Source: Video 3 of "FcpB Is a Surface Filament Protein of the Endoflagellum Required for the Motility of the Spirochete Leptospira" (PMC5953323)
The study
Leptospira are thin spirochete bacteria with one flagellum attached at each pole, lying inside the cell in the periplasm. The authors study a Leptospira biflexa mutant with a Himar1 transposon inserted in the gene fcpB, and compare wild-type, mutant and complemented cells.

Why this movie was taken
It is one of three matching videos: wild-type (Video 1), fcpB mutant (Video 2) and complemented strain (Video 3). This one shows the complemented strain, the mutant given an fcpB gene on a plasmid. The printed label is "fcp2(-/+)", presumably an earlier name for fcpB-/+; the species the added gene came from is not stated for this video. Live cells are in liquid medium with 1% methyl-cellulose, which makes it viscous. Single-panel dark-field microscopy, 100x oil objective, no fluorescent marker: objects that scatter light appear bright on black. About 125 ms between frames; printed clock 0 to 9.74 s. Scale bar 10 µm.

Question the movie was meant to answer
What are the cell shape, the shape of the cell ends and the movement of a complemented cell in viscous medium?

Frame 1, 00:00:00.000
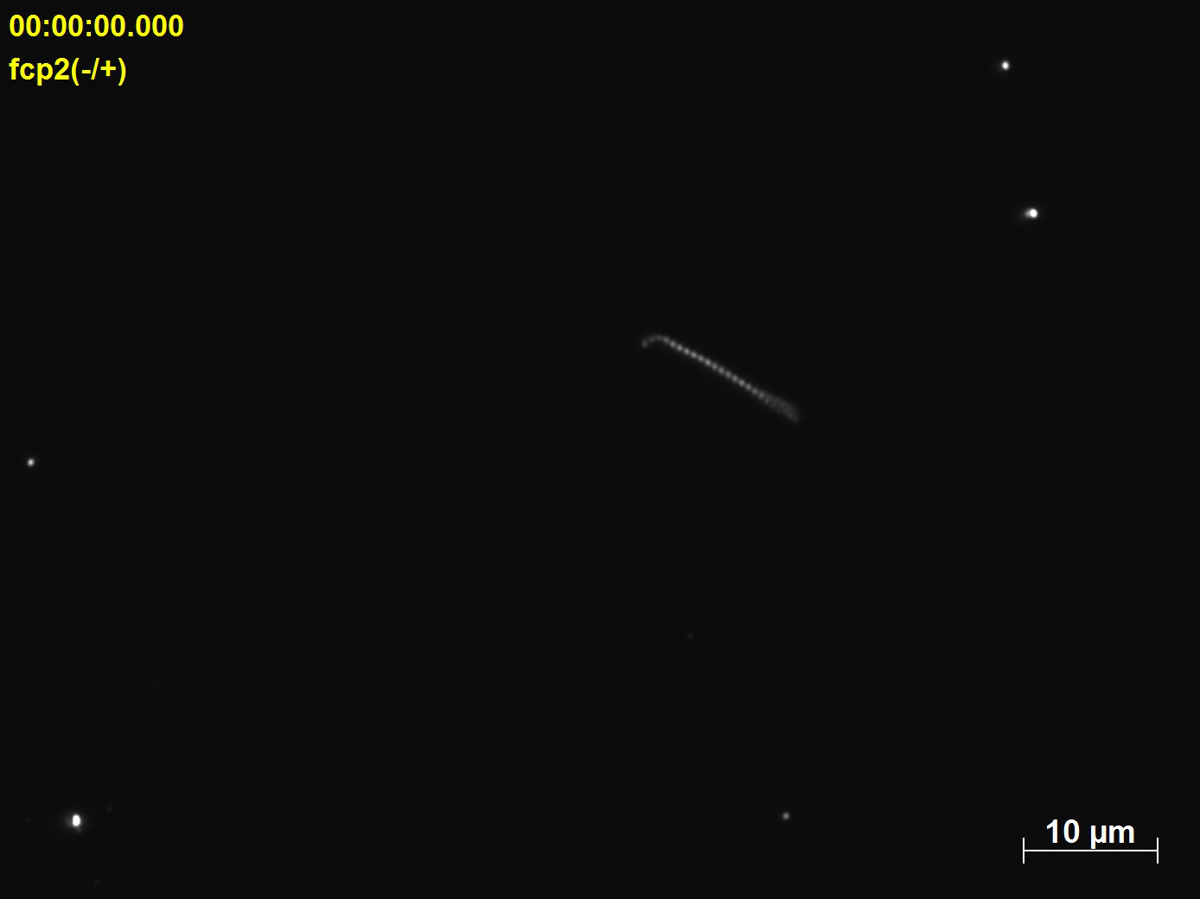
This is a single Leptospira cell, a spirochete whose tightly coiled, right-handed protoplasmic cylinder carries one short periplasmic flagellum anchored at each pole. From other work, motors at the poles turn these filaments beneath the outer membrane. The stiff, curved filaments bend the cell ends, which gyrate while the body counter-rotates and screws through the medium. In a swimming cell the leading end is typically a wide spiral and the trailing end a hook, and reversing the motors swaps the two shapes (PMC8837006). The bend depends on the filament's coat proteins, as shown for FcpA (PMC5892894). This strain tests whether restoring fcpB to the transposon mutant gives back curved ends and propulsion in viscous methyl-cellulose.

At the start, the cell is about 13 µm long and its axis is nearly straight. The regular beads along it, about 0.6 µm apart, are turns of the body helix scattering light. The ends differ: one is bent into a clear hook, while the other flares into a broad, faint, striated smear, probably a spiral end gyrating within the exposure, though defocus could contribute. This asymmetry fits a translating cell with the smeared end leading, but one frame cannot show movement or direction.

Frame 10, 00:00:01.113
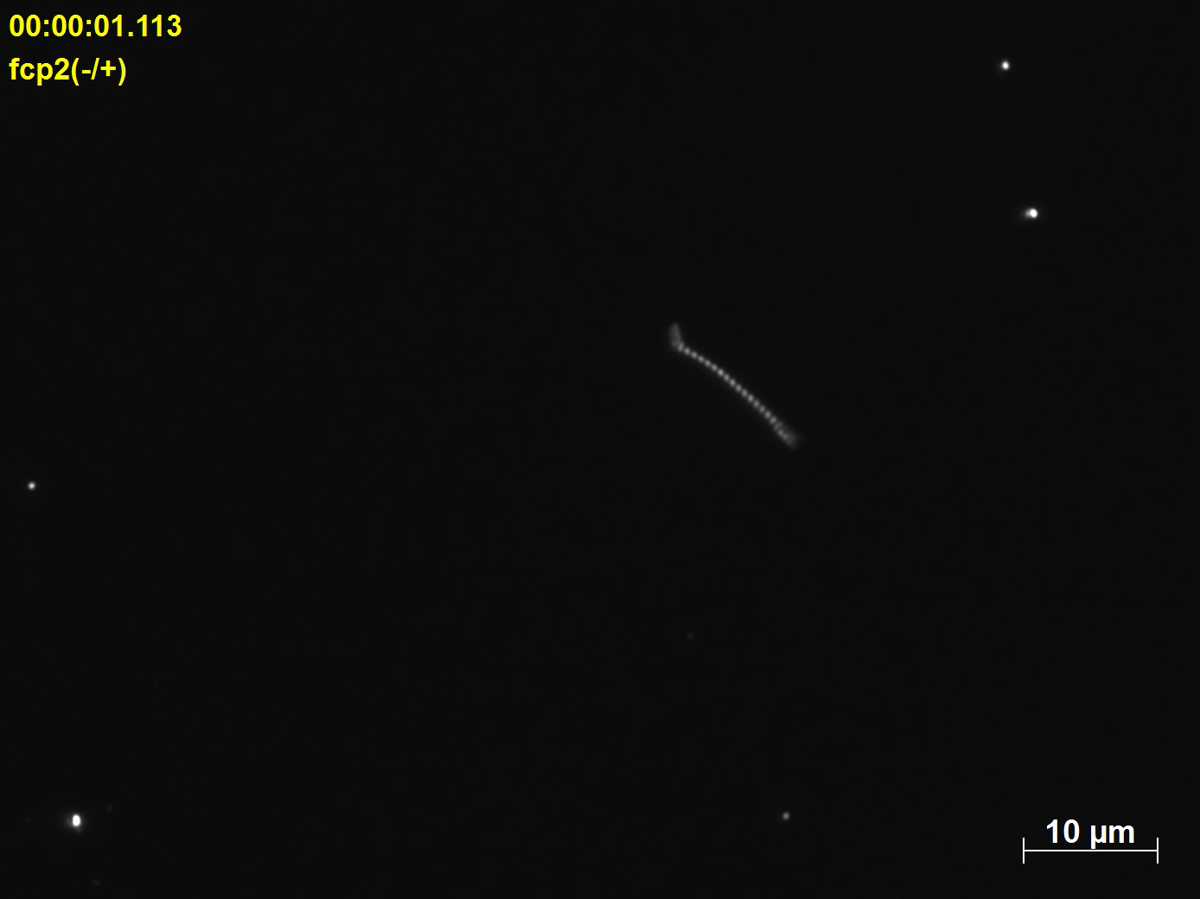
The cell is alternating swimming direction, as expected if its two polar motors change rotation sense. It first advances about 1.3 µm toward its smeared end in 0.24 s, roughly 6 µm/s, supporting the earlier guess that this end was leading. By 0.36 s the end shapes have swapped, with the former leader now bent and the former hook drawn out and striated, and the cell has backed up about 1.8 µm in one frame, roughly 15 µm/s. From 0.49 to 0.74 s both ends are hooked and the cell hardly moves; in other work such symmetric ends accompany rotation without net travel (PMC8837006). Both hooks lie on one side of the body and by 0.74 s have crossed to the other, so the ends still turn during the pause. The original leader then splays again and the cell returns about 2.3 µm toward it, ending about 1 µm from its start.

The middle keeps its regular coils while the ends reshape within about 0.1 s, so force is probably generated at the poles. The axis also tilts by about 10° and curves gently. A free particle some 50 µm away wanders irregularly by nearly 2 µm, too far off to test flow at the cell, but back-and-forth travel that follows the end shapes points to active swimming. Bent, mobile ends are consistent with restored flagellar function.

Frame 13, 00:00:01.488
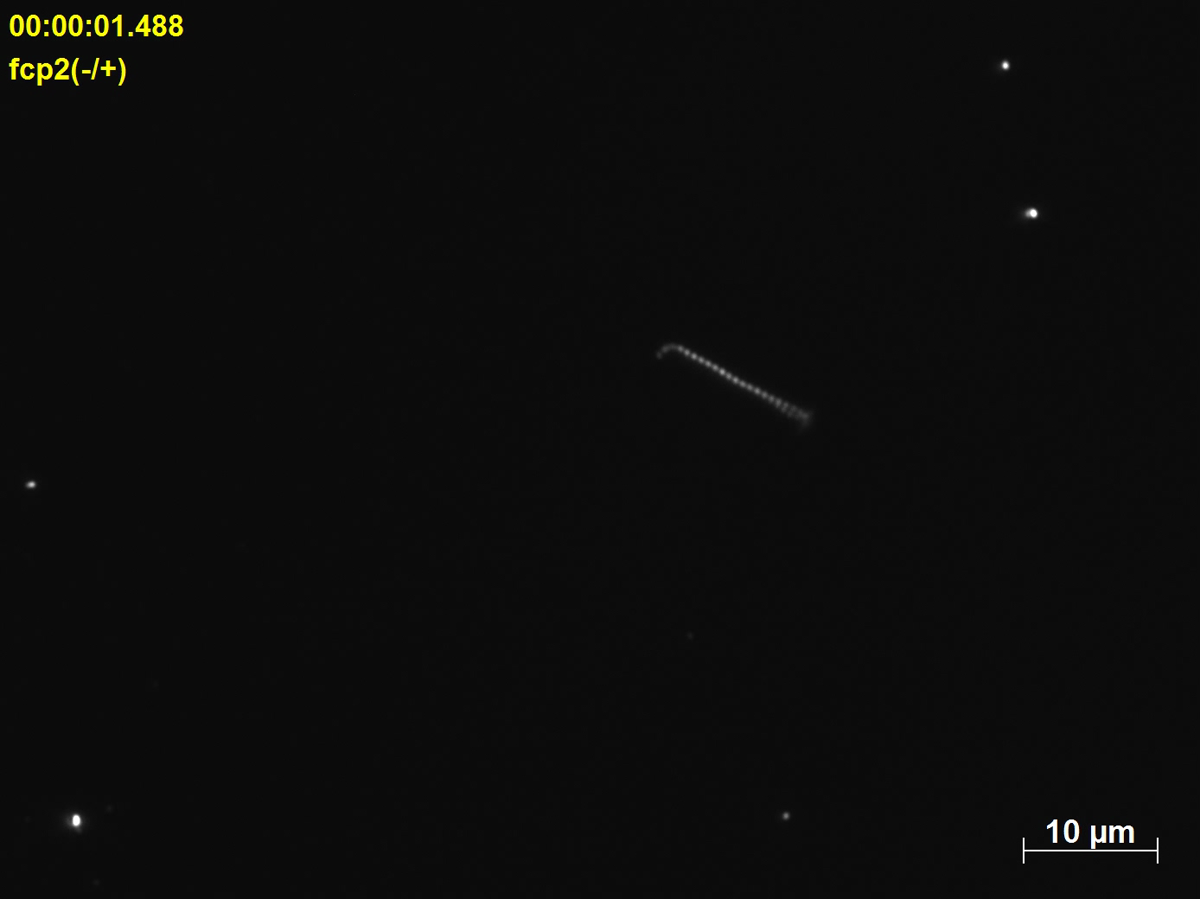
The cell is reshaping its ends without travelling, so its two polar motors are probably passing through a state in which their thrusts roughly cancel. At 1.24 and 1.36 s both ends are bent into hooks facing opposite sides of the body, and the cell's midpoint shifts by less than about 0.5 µm over the whole interval. This supports the link made earlier between symmetric ends and little travel. The hooks look fairly sharp and hold similar orientations in both frames, which suggests slow turning or a brief pause, although sampling near whole turns could look the same.

By 1.49 s one end is again broad and striated while the other stays hooked, restoring the asymmetric spiral–hook form used for swimming; one motor has probably changed rotation sense, but no run has followed yet. Meanwhile the gently curved axis straightens and tilts by about 10°, probably from sideways drag on the bent ends. The coil spacing stays regular, so the body cylinder flexes without losing its helix.

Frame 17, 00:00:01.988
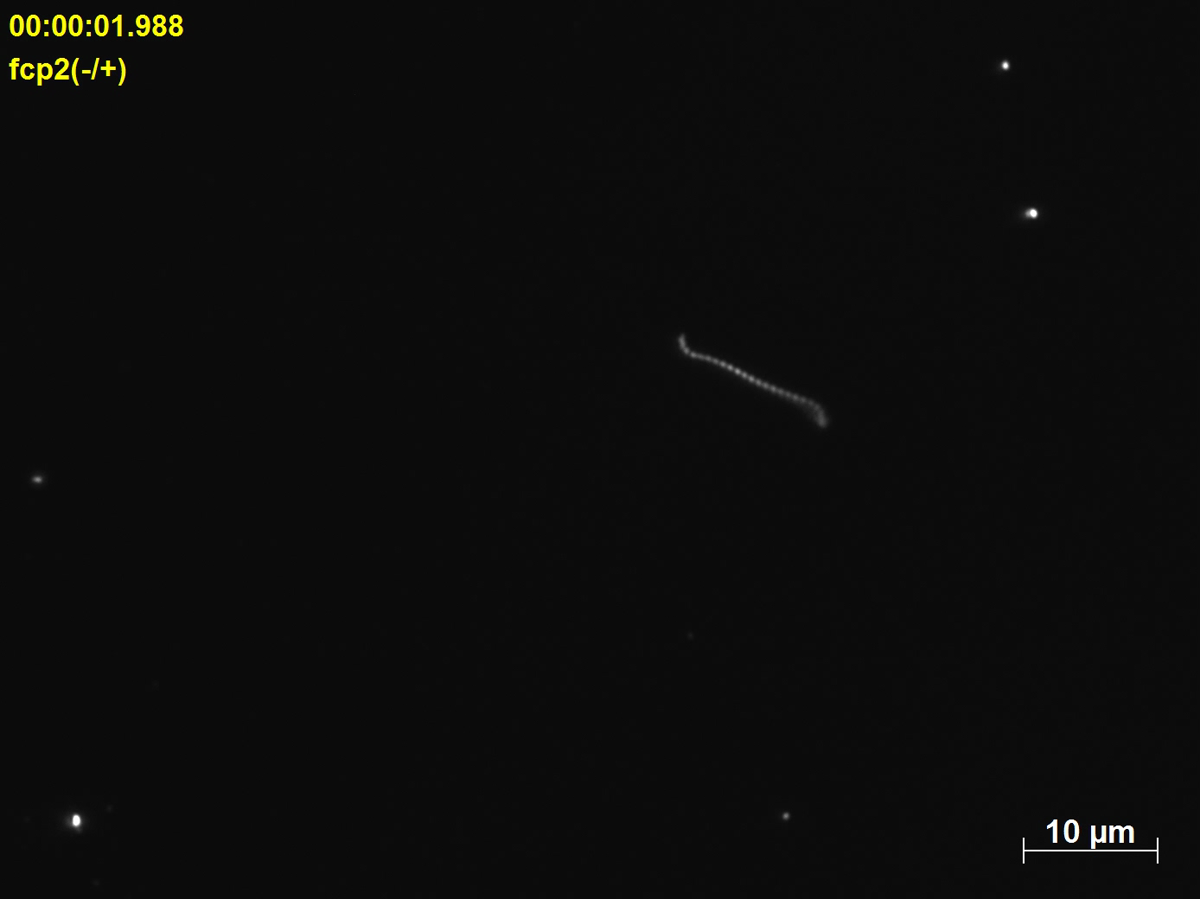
The cell holds nearly in place for a quarter second, then makes one short advance and stops again, so its two polar motors probably drive a net push only briefly. Until 1.74 s its position barely changes, even though one end keeps its hook while the other goes from broad and striated to bent. By 1.86 s that second end is striated again and the cell has moved roughly 0.8 µm toward it, or 6–7 µm/s over that frame, consistent with a leading spiral end.

By 1.99 s both ends are bent and travel has nearly stopped. The hooks pointed to the same side at 1.74 s but now lie on opposite sides, so the ends turn relative to each other, as expected from separate motors. The body bows, then takes a shallow S, while keeping its coils. Repeated spiral-to-hook changes may be motor reversals, but one gyrating end caught at different phases could look similar.

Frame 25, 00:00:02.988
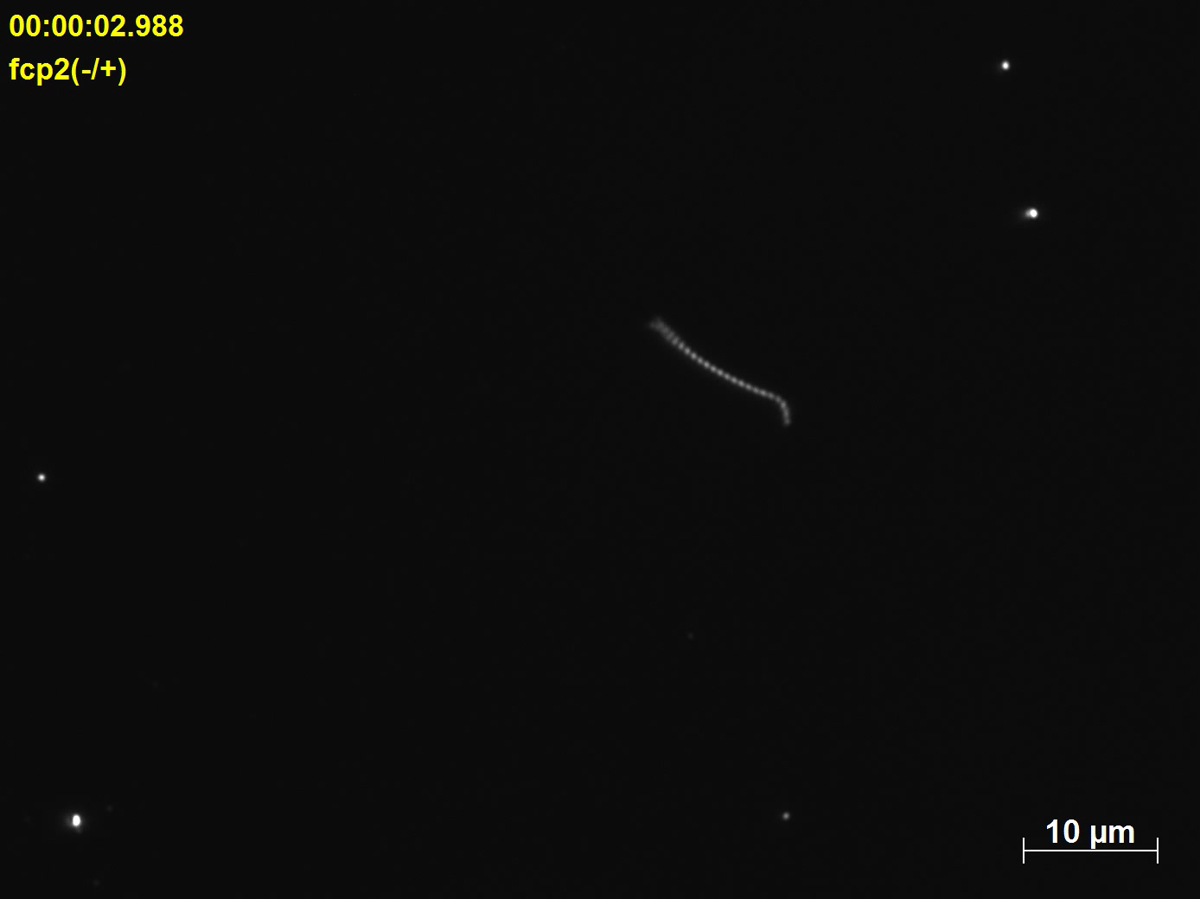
The cell reverses several times before setting off in a new direction, probably because both polar motors keep switching rotation sense. At 2.11 s the end that has long been hooked still is, and the other end is a broad, striated spiral, with the cell about 0.7 µm further toward it. By 2.24 s the shapes have swapped and the cell has jumped about 2.2 µm toward the new spiral, roughly 17 µm/s. By 2.36 s they have swapped back, and by 2.49 s the cell has returned about 1.9 µm. Two reversals thus fit within about 0.4 s, and the spiral end leads in both.

From 2.61 to 2.99 s the cell travels about 2.4 µm the other way, in two steps separated by a pause at 2.86 s with both ends bent. In the second step the former hook opens into a splayed, leading spiral and the former spiral becomes a crisp hook behind it. The first step fits less well, because the cell moves about 1.4 µm toward an end that is hooked at both 2.61 and 2.74 s; a brief switch between frames is possible. The distant free particle does not follow these moves, so they are probably propulsion. The body bows, straightens and bows the other way, keeping its coils.

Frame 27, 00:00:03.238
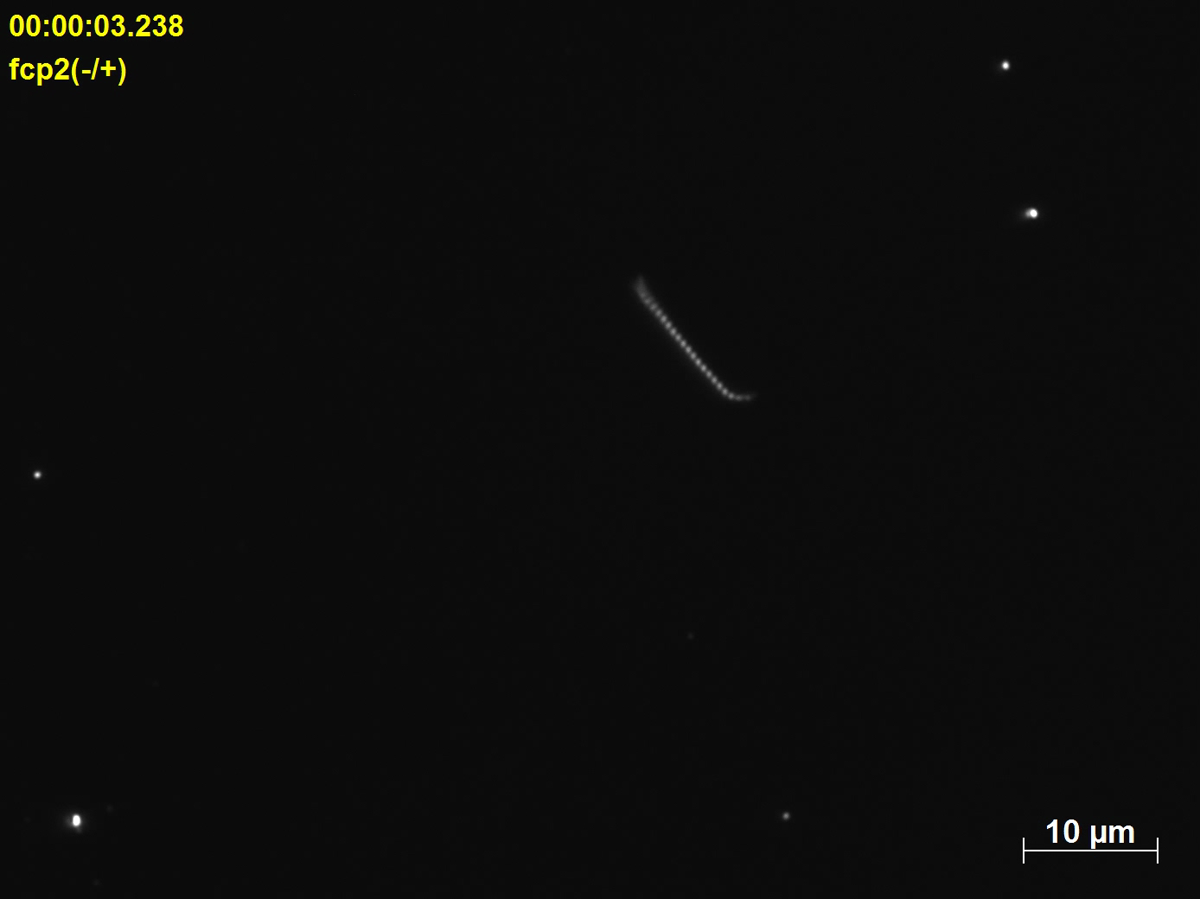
The cell keeps its swimming polarity and speeds up, so both polar motors are probably holding the rotation senses that set up the last reversal. The splayed spiral still leads and the hook still trails at all three time points while the cell advances about 3 µm in 0.25 s, roughly 12 µm/s against about 7 µm/s before. The distant free particle moves only about 0.3 µm, so this is propulsion. That distance spans about five coil pitches. If the body screwed forward without slipping, as other work suggests it nearly can in methyl-cellulose (PMC8837006), it would turn about 20 times per second, too fast for this frame rate to resolve.

The hook stays on one side of the body until 3.11 s and lies on the opposite side by 3.24 s, as expected if it gyrates, although the number of turns is unknown. The axis swings by about 20° and its bow straightens, probably through uneven sideways drag on the ends, so the run steers as it advances. Sustained spiral-first travel strengthens the case for restored flagellar function.

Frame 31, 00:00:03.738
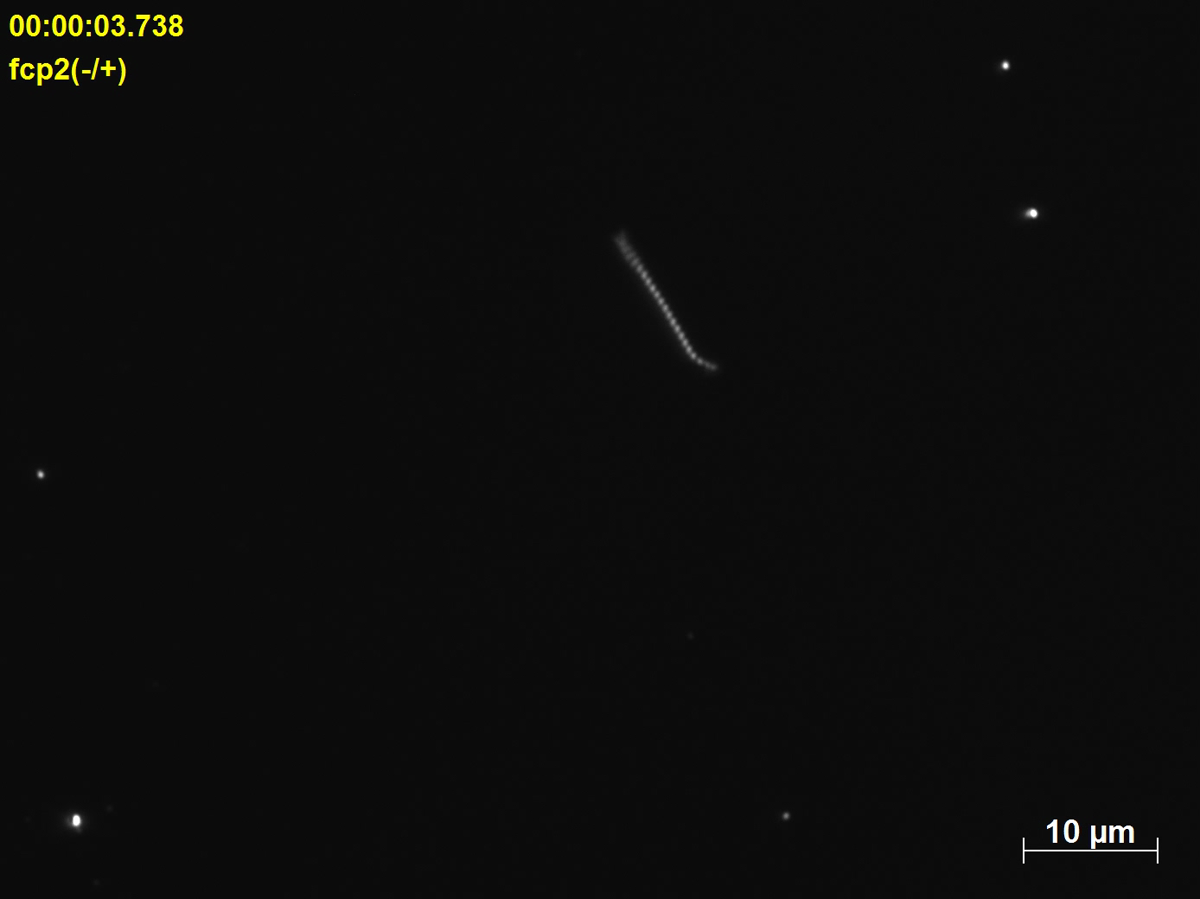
The cell interrupts its run and then resumes it with the same end leading, so one or both polar motors probably changed rotation briefly and then returned to the swimming combination. It gains about 1 µm over the first 0.25 s. By 3.49 s both ends are clear hooks on opposite sides of the body, and over the next 0.125 s it moves only a few tenths of a micrometre. At 3.61 s both ends look splayed, the rear one striated. By 3.74 s the front is a spiral and the rear a hook again, and the cell has jumped about 2 µm, roughly 15 µm/s over that frame.

Stalling with matched ends and surging with unlike ends supports the two-motor picture. The rear end's splay at 3.36 and 3.61 s could be a brief reversal or a hook smeared as it gyrates; these exposures cannot tell. The loose particle moves only about 0.2 µm against roughly 3.5 µm for the cell, so this is propulsion. The axis turns by about 8°, while the body keeps its coils.

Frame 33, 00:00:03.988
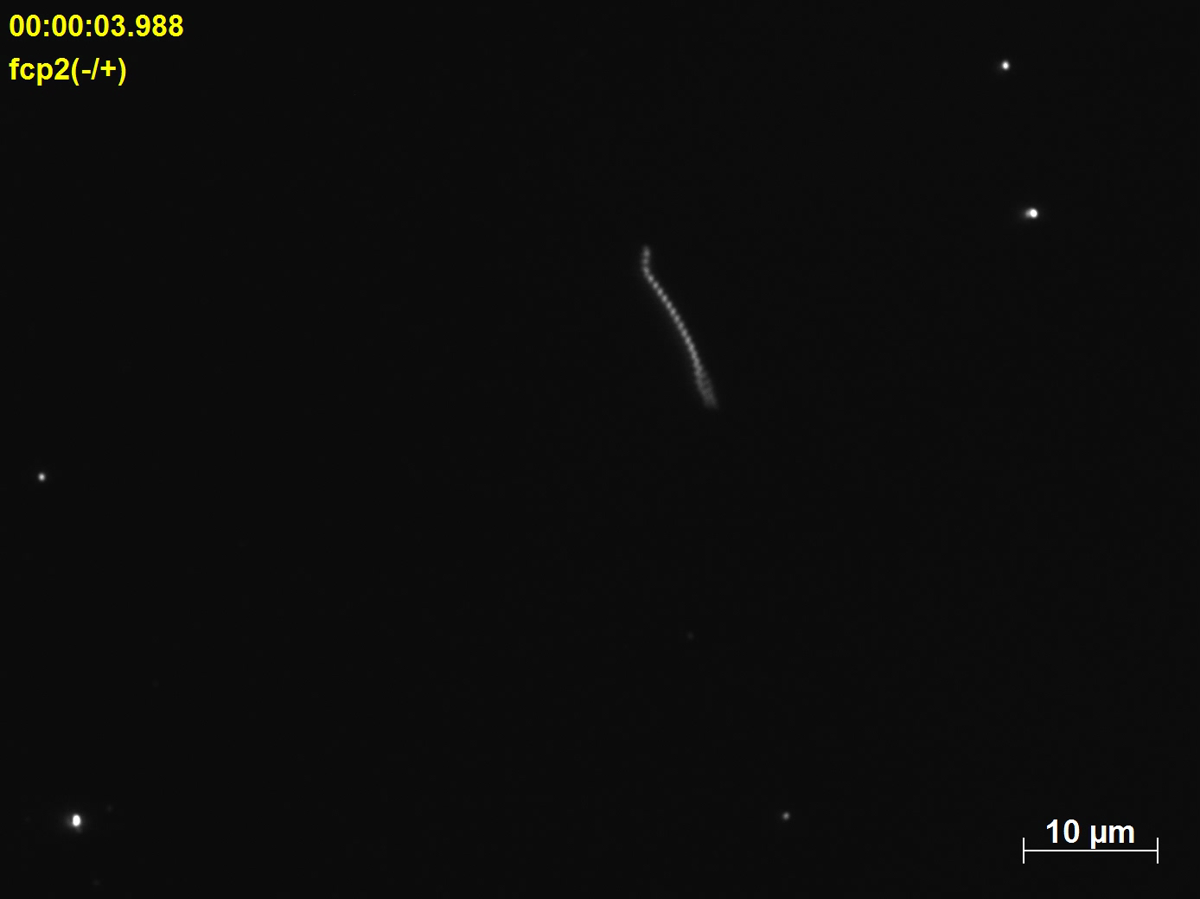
The cell reverses, probably because both polar motors switch rotation sense, and their changes seem slightly staggered. At 3.74 s it still has the form of the previous run, spiral in front and hook behind. By 3.86 s the rear hook has opened into a broad, faint loop while the old front end is still smeared along the axis, and the body's midpoint has already slid about 0.7 µm backwards. By 3.99 s the old front end is a crisp hook and the old rear end a striated spiral, and the cell has moved about 1.3 µm further toward that spiral, roughly 10 µm/s.

The exchange therefore takes no more than about 0.25 s, with the old rear end apparently changing first, although a hook smeared by gyration at 3.86 s could look similar. The distant free particle shifts only about 0.2 µm, and nothing else suggests that drift carried the cell back. The body tilts by several degrees and bows while keeping its coils. Again the spiral leads, adding to the evidence that this complemented cell can reverse in viscous medium.

